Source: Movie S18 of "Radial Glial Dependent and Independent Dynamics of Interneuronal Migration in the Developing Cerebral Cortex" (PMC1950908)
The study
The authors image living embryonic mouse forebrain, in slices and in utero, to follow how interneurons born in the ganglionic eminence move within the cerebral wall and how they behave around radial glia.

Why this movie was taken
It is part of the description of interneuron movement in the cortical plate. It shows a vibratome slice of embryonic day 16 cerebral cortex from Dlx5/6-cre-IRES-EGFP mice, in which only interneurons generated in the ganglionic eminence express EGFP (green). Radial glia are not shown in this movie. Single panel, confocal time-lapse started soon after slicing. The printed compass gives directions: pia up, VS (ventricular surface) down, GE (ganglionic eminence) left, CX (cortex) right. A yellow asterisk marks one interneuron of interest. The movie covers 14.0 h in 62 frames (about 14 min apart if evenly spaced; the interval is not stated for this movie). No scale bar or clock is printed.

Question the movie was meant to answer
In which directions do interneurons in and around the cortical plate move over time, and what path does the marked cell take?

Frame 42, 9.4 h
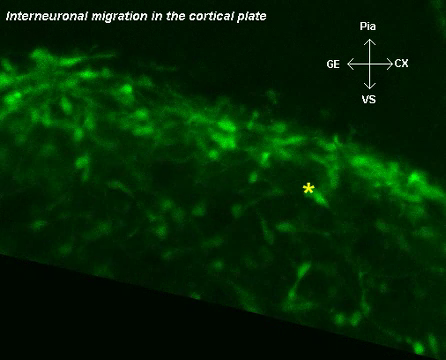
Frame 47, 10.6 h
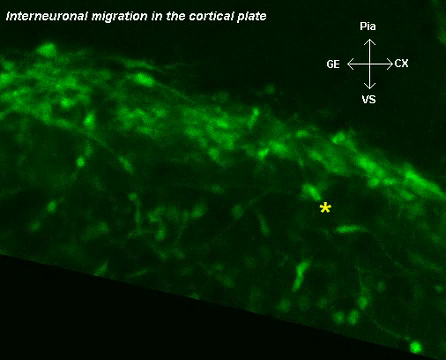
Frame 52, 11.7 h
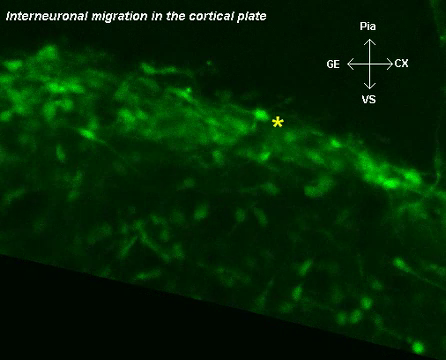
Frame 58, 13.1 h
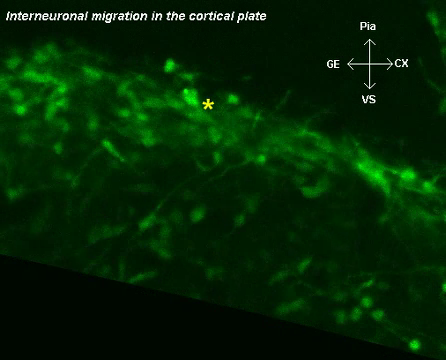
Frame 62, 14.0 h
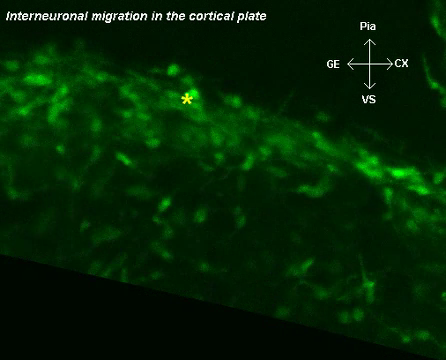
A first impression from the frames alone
The marked cell's return is far faster than its descent, or the track changes cell. Seen: the asterisk and bright soma relocate by about four to five soma lengths in the single interval between 10.8 and 11.0 h, and the eminence-ward run between 11.9 and 12.4 h is also very rapid. The earlier descent used steps of about one soma length and then stalled. Established: interneurons translocate in jumps, so fast single steps can occur, and a process already linked the stalled soma to the band. Inference: a cell might return quickly because the new process is already anchored in the band, or the band may be a faster substrate. The size of the step also makes an identity switch plausible, especially as several cells overlapped at the stall site. The claimed round trip depends on this one step.

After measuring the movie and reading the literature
Stalled neuron may leap back along its process
In a slice of embryonic mouse cortex, one bright neuron parked below the surface layer for about three hours disappears from that spot and, in the next image, a similarly bright cell body appears about five cell lengths away in line with a thin process seen beforehand; this is more likely one fast jump than a change of cell, but a single event in a crowded region cannot settle it.

An interneuron is labelled on a path up to the top of the cortex, along the surface, down into the upper cortical plate and back. The first reader noticed that the return depends on one very large step and asked whether the label had changed cell.

The step is in the pixels, once. Between frames 48 and 49 the marked soma position moves 60 px, about 4.6 soma lengths, after twelve intervals of near standstill. There is no sign of drift or missing time.

Is it one cell? The test that would decide, fast imaging with depth or a photoconverted cell, cannot be run on this file. The chance test I could run came out against the claim: among 47 strong losses not explained nearby, 2 had a matching gain at such a distance in the same frame pair (4%), no more than in time-shifted pairs (7%). A loss half as strong as the new soma's gain also lies only 19 px from it. In favour, similar light is lost and gained with the same peak brightness, and a swelling on the stalled cell's process lies 1-2 px from the line to the new soma, against 7-12 px for three other band positions, though that line was chosen after seeing the event. I put a true jump at 0.65. Anchoring of the process and any pulling are untested.

A second weak point comes earlier. From at least frame 22 another cell sat at the stall site. At frame 36 the dim descending cell merged with it; at frame 49 the brighter left and a dimmer stayed. Brightness suggests the resident travelled, shape by eye suggests the opposite. The round trip of one cell falls to about 0.3.

The wider idea that returning is faster than descending is not supported: it rests on one step. The first ascent had steps to 31 px, the descent to 21 px. No 60-px step appears in 0 of 3 label-tracked movies; S17 labels reach 42 px in unknown scale, and its descending and ascending cells have similar maxima.

The paper reports the turn-back in the caption and average rates of 40-46 um/h; in the passages read and Figures 1 and 4-8 I found neither this step nor the overlap. Pause, swelling and jump are well described; the nearest study opened gives a mean translocation of 15 um. What is left as new is one possibly larger step. Its main use is a caution about the marked cell's identity.

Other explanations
1. Label switch at 48->49, the stalled cell leaving focus and another soma appearing in the band (about 0.35). For: a soma is still at the stall site; strong gains and losses are common (1.7 and 2.4 per frame pair); distant matches are no commoner than chance, and the band cell near (305,134) could have stepped 19 px into the new position. Against: swelling in line with the new soma; similar peak brightness; the remaining soma can be the earlier resident.

2. Swap between marked cell and resident during the overlap, frames 36-48 (about 0.5; compatible with a real jump). For: brightness. Against: shape by eye. Unresolved.

3. Time gap, splice or drift (under 0.03): no sign.

4. Faster substrate, or a general return-faster-than-descent rule (about 0.1): rests on 1 step. First ascent had steps to 31 px, descent to 21 px, and 4 of the 6 measured return steps were 18 px or less. In S17 a descending and an ascending cell have similar maxima. No cause was tested.

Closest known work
Nearest, PMC7642122 (opened by passages): live MGE interneurons in explant assays; swelling extension precedes soma translocation; mean translocation 14.9 um, mean maximum speed 132 um/h, mean pause 31 min. Same: pause, swelling in the process, jump. Left as new: only a possible larger step back towards the marginal zone, in 1 event, with assumed scale.

PMC1950908 (source, opened by passages): same cell and turn-back; lacks the step and the identity problem.

PMC3236753 (opened by passages): multidirectional marginal-zone migration in newborn mice, about 31-45 um/h. Differs: tangential average rates, no radial return.

PMC5847171 (search result only): saltatory migration with intermittent nuclear jumps.

PMC11412908 (search result only): tangential-to-radial switch and leading-process dynamics.

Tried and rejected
- Chance test of distant loss/gain matching: came out against using matched light as proof (2 of 47 vs 7% time-shifted).
- First impression that the stalled soma never left, because a soma remains: weakened, not excluded, by the earlier resident and the light lost.
- Dropped frame, splice or drift: no sign.
- Blob (279,150) as sole source of the new soma: its box loses only 2.7 against a gain of 11.1. The band cell near (305,134) remains possible.
- Patch correlation of remainder with resident: inconclusive.
- Automatic linking of all cells: too crowded for a fair step distribution by heading.
- Late track, frames 54-57: several candidate somata by eye.
- Asterisk tracking in S15: no usable labels.

